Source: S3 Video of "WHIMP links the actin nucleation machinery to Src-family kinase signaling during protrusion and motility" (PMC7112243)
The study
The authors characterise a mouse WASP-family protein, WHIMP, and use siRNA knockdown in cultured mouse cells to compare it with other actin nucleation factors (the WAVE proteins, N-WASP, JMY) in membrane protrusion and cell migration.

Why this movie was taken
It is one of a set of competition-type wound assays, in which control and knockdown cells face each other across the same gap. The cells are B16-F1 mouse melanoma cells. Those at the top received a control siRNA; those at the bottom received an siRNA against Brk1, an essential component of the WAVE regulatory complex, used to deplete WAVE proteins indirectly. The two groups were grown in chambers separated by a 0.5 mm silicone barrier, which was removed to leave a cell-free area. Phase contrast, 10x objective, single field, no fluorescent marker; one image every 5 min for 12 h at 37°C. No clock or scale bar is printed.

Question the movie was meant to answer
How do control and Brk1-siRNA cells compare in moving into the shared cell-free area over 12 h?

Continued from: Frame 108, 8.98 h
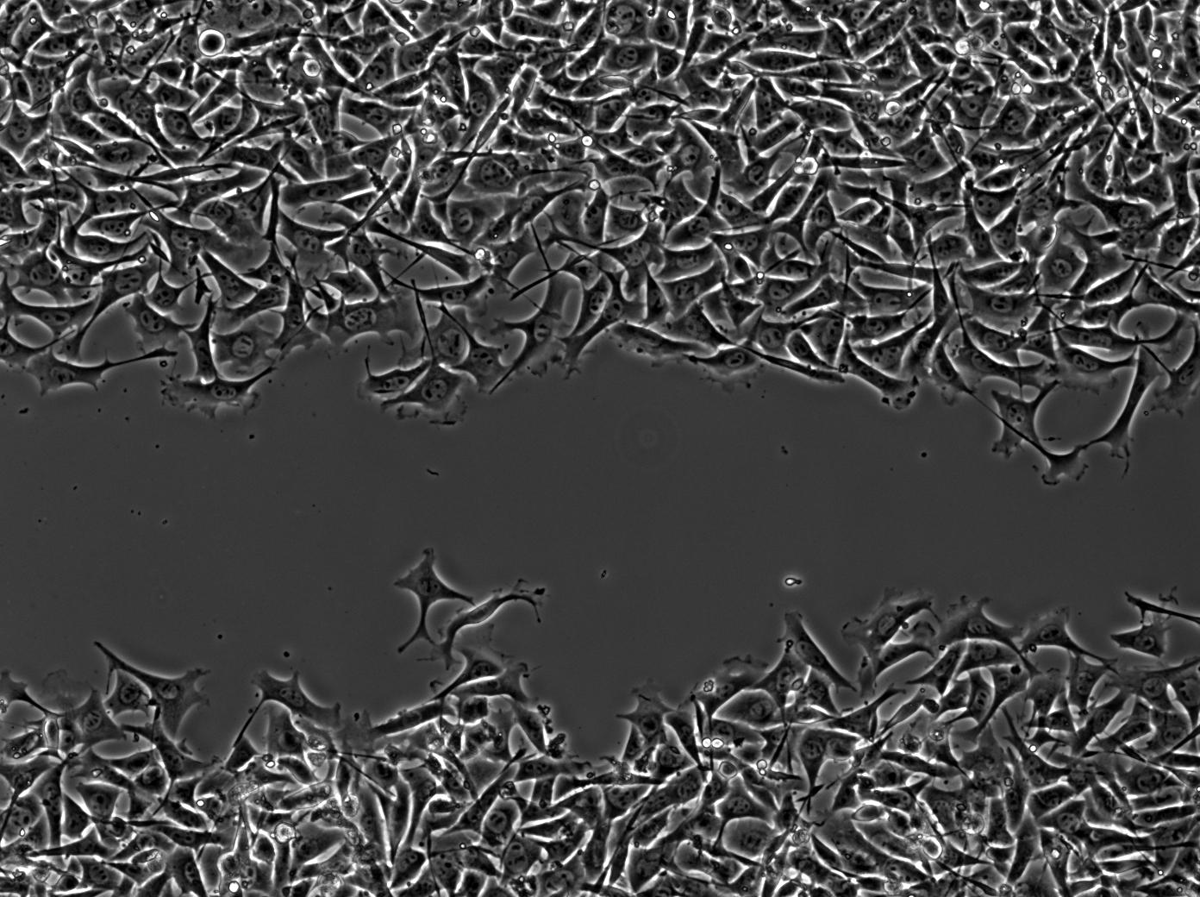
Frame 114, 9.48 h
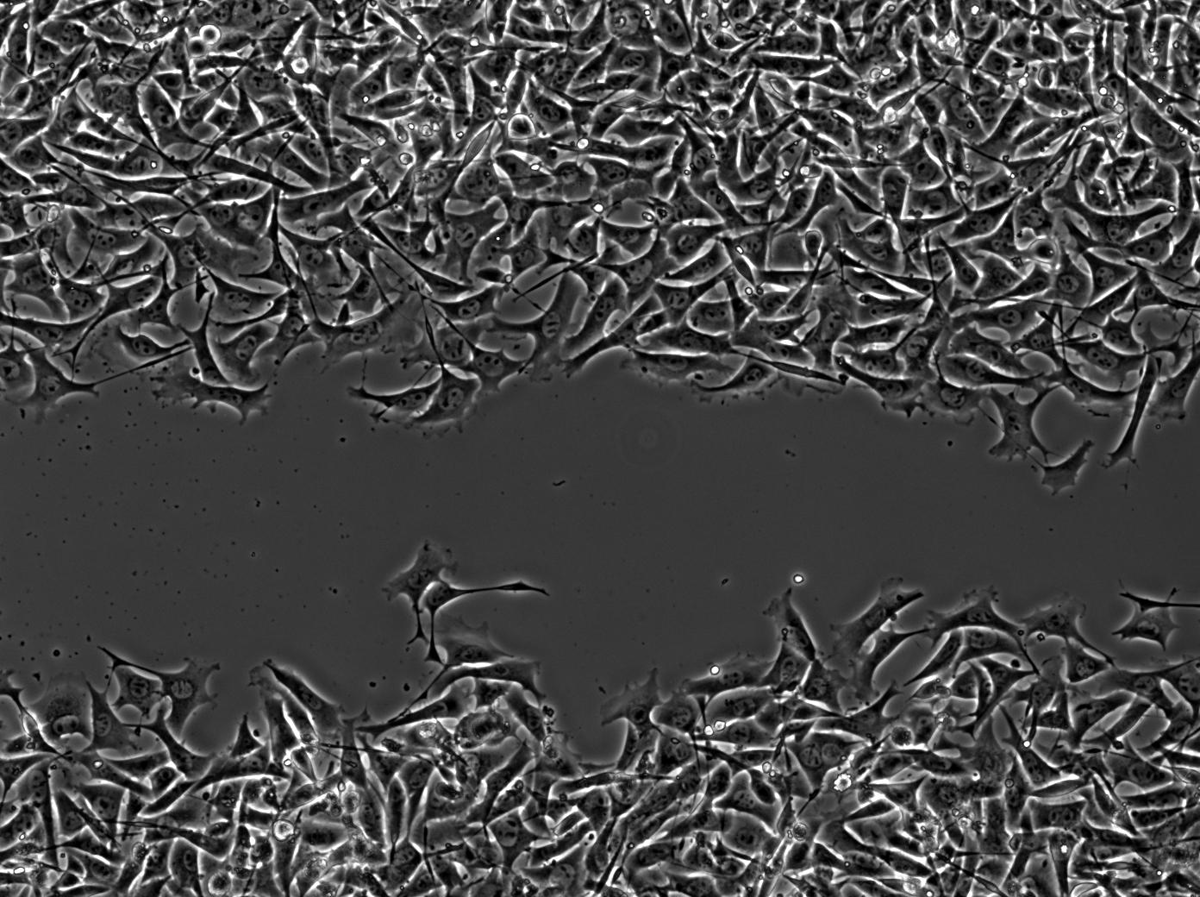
Near the far right, control cells break contact but do not turn their freedom into fast advance. The end-to-end pair parts by about 9.06 h. The outermost cell then draws in the long tail that still tied it to its sheet and ends compact with a spiky rim, only about 10 µm farther out. Its partner's fan narrows to a slender tip. Separation fits weak adhesion between these cells; release of the rear alone does not drive migration without a strong front. Just behind them, broader fans fill a neighbouring stretch of margin by roughly 20 µm.

The freed Brk1-siRNA cell goes the other way from what I suggested: its forked tip thins into a long process instead of becoming a front, while its body shifts some 30 µm sideways against the stray. Contraction or a competing front there could explain this. A follower behind it spreads a fan about 15-20 µm outward, and a far-left edge cell flattens broadly into a recess, so spreading persists with modest gain. The stray's outer end widens slightly without travelling.

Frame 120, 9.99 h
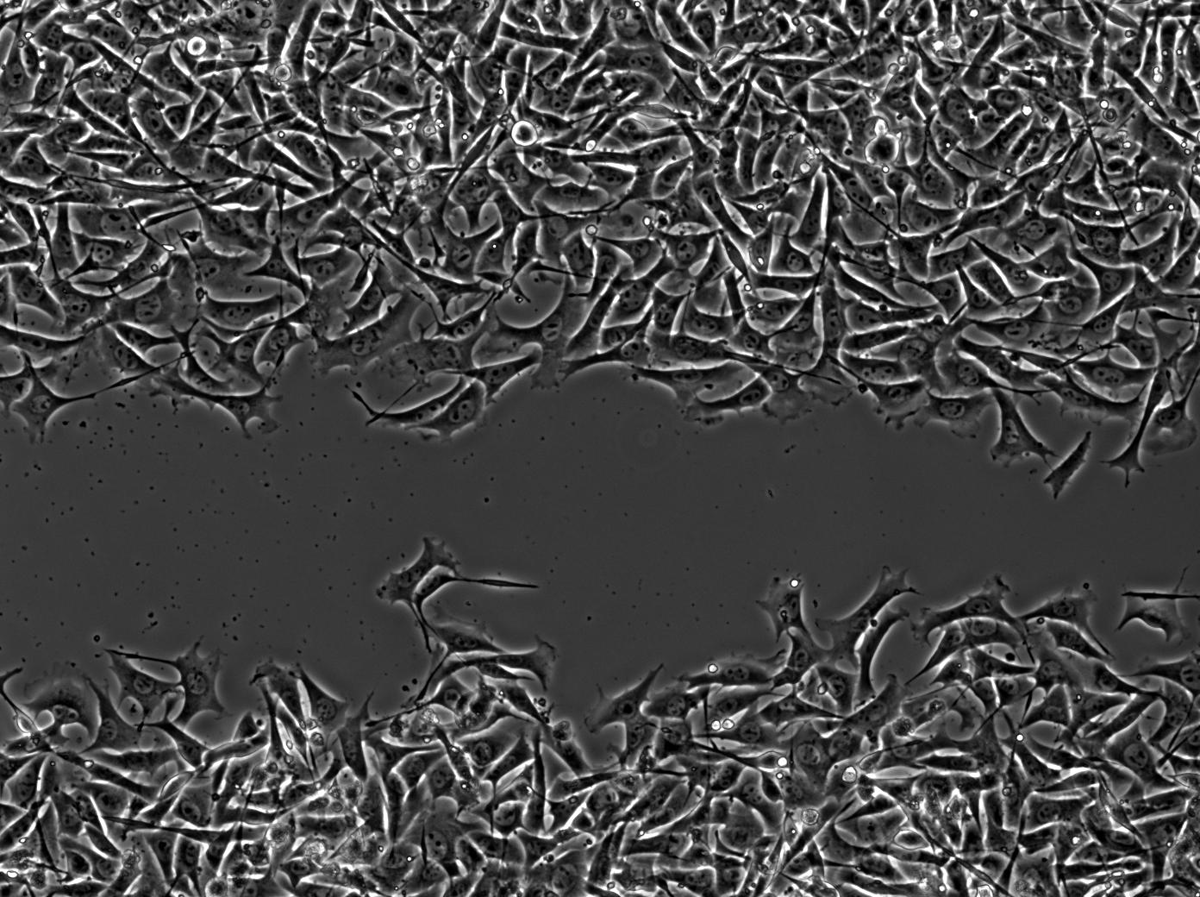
Near the far right, control cells gain ground through a new front rather than the two that broke away. An edge cell behind them spreads a broad fan from about 9.7 h, its rim gaining roughly 30-40 µm. The outermost cell instead loses its spiky sheet and narrows to a rod, barely advancing, so freedom without sustained branched-actin protrusion still gives little travel. Its former partner rebuilds a small fan at its slender tip. Elsewhere, control fans gain about 15-25 µm, notably at the far left and right of the middle.

A pointed Brk1-siRNA edge cell right of the middle broadens its tip, and its body follows over a thinning rear, so protrusion there becomes movement. Another cell beside the recess loses its fan and becomes spindle-shaped, so such gains remain patchy. The freed cell's long process straightens without becoming a front, while the stray hardly travels.

Deep in the control sheet, a rounded cell now carries bright, lobed blebs; dying or dividing are both possible.

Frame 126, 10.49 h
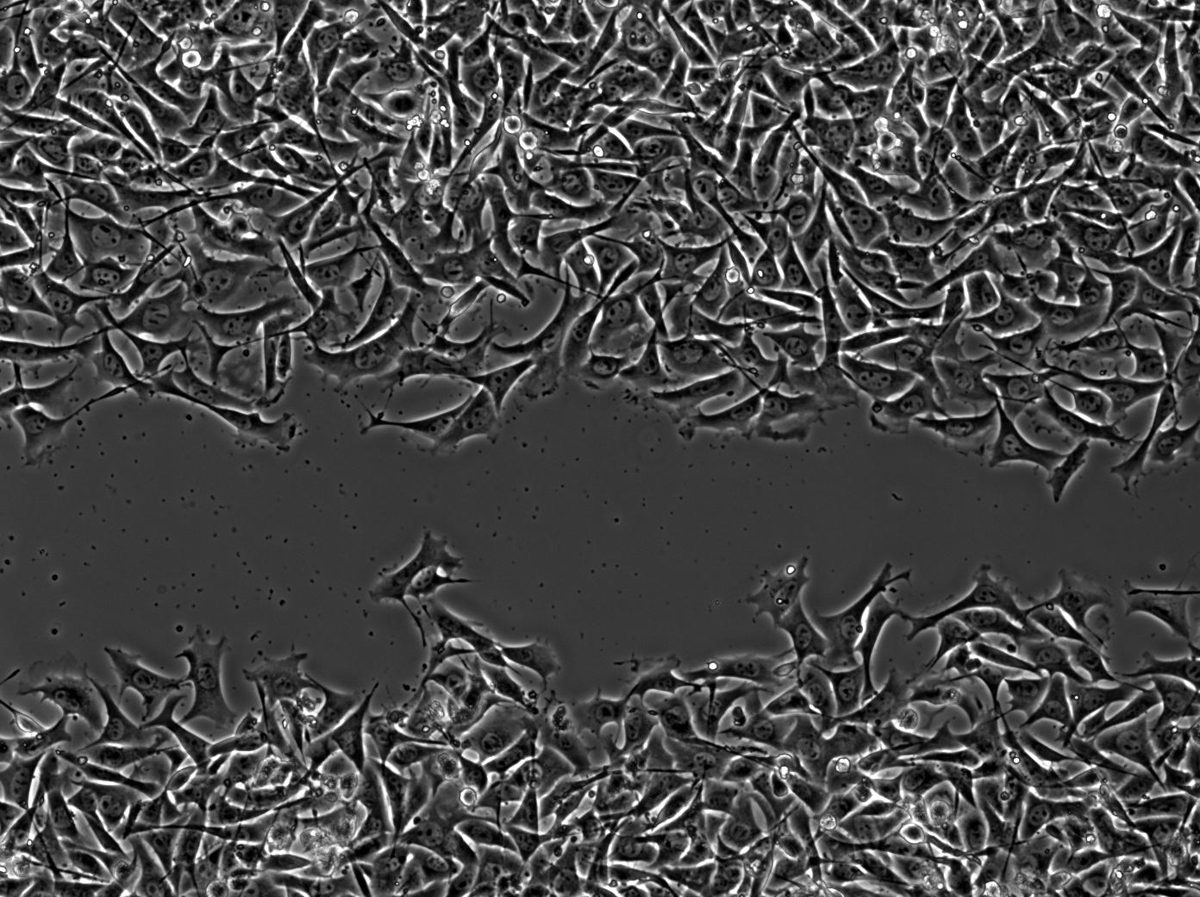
A dividing cell now shows that proliferation continues inside the control sheet. Well behind the front, a rounded, phase-bright cell becomes two touching round cells by about 10.3 h, and they separate within minutes, as in cytokinesis. Division may add to crowding, but too far back to explain individual edge advance. The blebbed cell elsewhere shrinks to a cluster of bright lobes, making death the likelier reading. Granular, phase-bright clusters are also conspicuous in the left part of the Brk1-siRNA sheet, so probable cell death is not confined to controls.

Control edge fans gain about 15-25 µm at the far left and right of the middle. On the left, another edge cell's broad fan collapses within minutes. Near the far right, followers catch the outermost rod-shaped cell: one follower's tip reaches it by about 10.2 h and broadens against it, while its former partner remains some 25 µm away. The rod itself hardly advances, so regained contact does not restart its front.

The freed Brk1-siRNA cell withdraws its long process by roughly 55 µm while its body stays put, so contraction shortened this arm without producing travel. Several left-hand edge cells, and one right of the middle, spread broader sheets but gain only about 10-15 µm. Protrusion clearly persists, but its yield in this half hour is lower than the control's.

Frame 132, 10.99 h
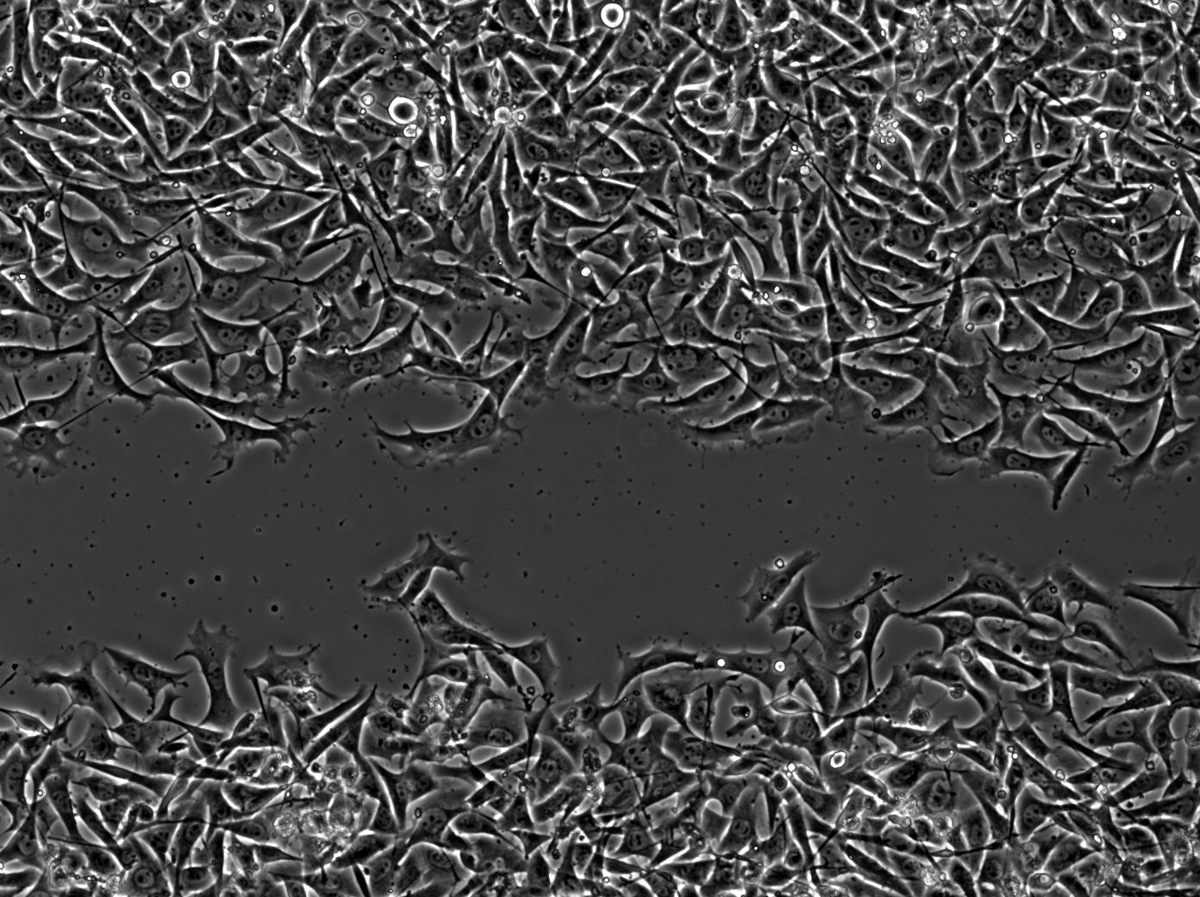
Control cells still gain ground where protrusion turns toward the gap. Left of the middle, the slender edge cell pair stops relying on its narrow side arm: from about 10.6 h a ragged sheet spreads along its gap-facing flank, gaining roughly 15-20 µm and leaving a crescent with open substrate behind. Rac-driven branched actin spreading along that flank would explain this. Near the far right, a fan behind the stalled rod-shaped cell gains roughly 10-20 µm, so followers are catching up while that cell barely moves. At the left, edge cells become spiky with little net gain, probably as sheets retract between points that stay attached.

Brk1-siRNA cells reshape, but their margin also moves. One fan right of the middle narrows into a slender cell, neighbouring edge cells stretch along the margin, and right-hand fans gain perhaps 10 µm. The freed cell and the stray remain together without travelling, yet followers behind them close the distance and reach the freed cell by about 11 h. Averaged along the margin, this front gains about 8 µm, close to the control's 8-9 µm. Individual Brk1-siRNA cells therefore stall, but residual WAVE or an alternative nucleator, whichever supports them, now sustains advance of the group at nearly control speed.

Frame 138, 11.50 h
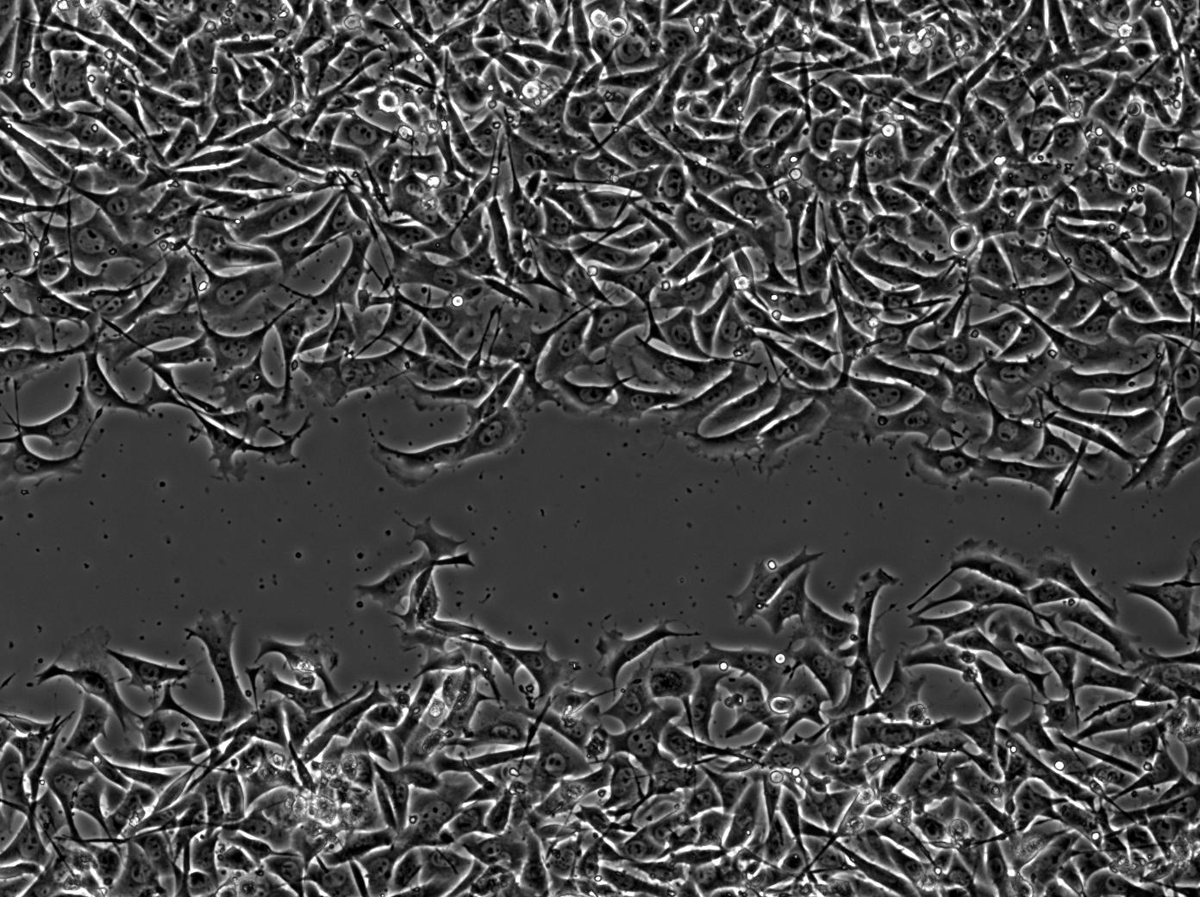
Both fronts are now mostly reorganising, and bare substrate still separates them. At the far left of the control margin, the spiky edge cell swaps its points for one smooth, gap-facing arc, becoming a crescent with open substrate behind. Branched actin refilling between the spikes while the rear lets go would explain this, although its rim gains only about 10 µm. Ragged sheets right of the middle and on the slender pair's flank creep out similarly, while the rod-shaped cell stays put.

Proliferation is clearer: two phase-bright cells deep in the control sheet each become touching pairs, and a flattened cell nearer the front rounds up from about 11.3 h, probably entering mitosis. Division could therefore raise pressure behind the edge, though no push is visible.

Among Brk1-siRNA cells, one right of the middle spreads a ragged sheet and gains about 15-20 µm; right-hand fans gain 10-15 µm. The stray reshapes and edges outward slightly, while the freed cell shortens beside it. Over this half hour the two sides gain similarly, so the control's lead comes mainly from earlier advance.

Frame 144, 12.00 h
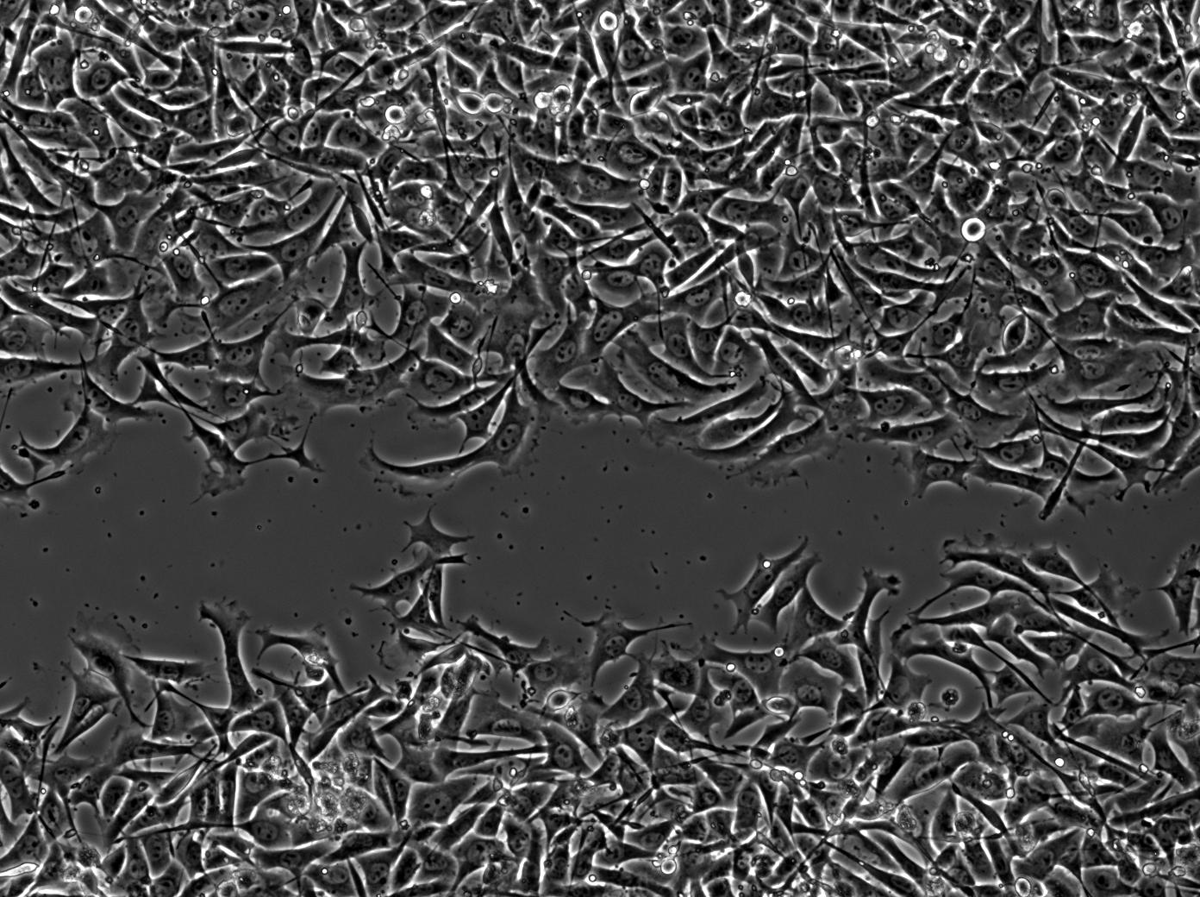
Neither side closes the gap. At its narrowest, the control crescent left of the middle and the stray (of unknown origin) are now only some 15-20 µm apart without touching. The crescent creeps outward roughly 10 µm while open substrate widens behind it, so traction continues with loose neighbour contacts. The far-left control arc does not last: its sheet collapses by about 11.9 h into slender, pointed cells, another front that Rac-driven assembly failed to sustain.

Brk1-siRNA cells still protrude. A left-hand fan broadens, and an edge cell right of the middle sends out a second arm and becomes star-shaped, with little body travel.

The rounded control cell becomes fully phase-bright but has not divided. One Brk1-siRNA edge cell also rounds up from about 11.6 h and turns phase-bright, probably for mitosis, so proliferation may feed both sheets. A small granular body that comes loose into a space inside that sheet looks instead like a fragment of a dead cell.

Overall, control cells led through earlier, more widespread conversion of protrusion into movement; Brk1 siRNA reduced or delayed this without abolishing it. One unlabelled field cannot confirm WAVE depletion.

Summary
B16-F1 cells migrate by extending thin sheets, gripping the substrate, pulling the body forward and releasing the rear. In these cells, Rac and the WAVE complex normally drive the Arp2/3-branched actin in those sheets; the movie shows only the resulting shapes.

Control cells protruded within 0.34 h. The first bodies followed by about 1.0 h, and leaders were about 100 µm out by 2.18 h. Cells moved loosely, breaking contacts and repeatedly collapsing and rebuilding fans. From about 4.3 to 7 h the foremost rim stayed near 210-220 µm while the average rose from about 110 to 165 µm, so followers were filling in behind stalled leaders.

Brk1-siRNA cells kept a mostly smooth front to about 3 h, apart from the right end, where the fastest early cell emerged from a clump of rounded cells and could be a settled stray. The margin then crept forward; more cells spread from about 6 h, and some bodies clearly followed from 8 h.

By 12 h the gap remained open. Cells divided in both sheets, and probable cell death was also visible in both.

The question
Control cells moved farther. Average advance from the starting margins, taking the gap as 0.5 mm and leaving out the stretch around the stray for Brk1 siRNA, is about 75 µm for control against 20 µm for Brk1 siRNA at 3.19 h, 165 against 55 at 6.97 h, 210 against 95 at 9.48 h, and 260 against 130 at 12.00 h. Over the first 5 h the rates are about 25 and 7 µm/h; from 7 to 12 h they are about 18 and 15 µm/h. Most of the control's final lead is therefore in place by 7 h. The right of the Brk1-siRNA front does better than its left (about 155 against 110 µm). Brk1 siRNA reduces and delays advance without abolishing lamellipodia-like sheets.

The comparison is clear for this field, but the movie only partly answers the question: there are no replicates, depletion is not shown, and density, proliferation or cell death may differ.

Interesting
1. *Late recovery of Brk1-siRNA cells.* Their advance roughly doubles in rate after about 7 h, which could mean returning WAVE, selection of poorly depleted cells, or compensation by another nucleator. In other work on B16-F1 clones disrupted in another WAVE-complex subunit, the few cells that still formed lamellipodia moved almost as fast as wild type, and complex-free sheets appeared in only 5-10% of cells after growth-factor stimulation (PMC9511706), so incomplete depletion is a strong candidate. The timing is fairly sure, the cause unknown. Test by staining WAVE2 and Brk1 in front cells over time, and with knockout clones or double knockdowns.

2. *Freed cells rarely travel far.* The foremost control cell drifted sideways and returned, and the early escapee and later freed cell on the Brk1-siRNA side also stalled. Neighbours may bias direction through contact inhibition. Confidence is moderate, from few cells. Test by tracking persistence in sparse and dense cultures, and after ablating a leader's followers.

3. *Edge cells become crescents parallel to the gap.* At 12.00 h several lie nested at the control front, and some Brk1-siRNA cells on the right share this shape; control cells in another competition movie of this series do the same. Broad protrusion with rear contraction could produce it, but crowding could too. The shape is clear, the mechanism speculative. Test with live actin and myosin reporters, Arp2/3 or myosin inhibitors, and varied density.

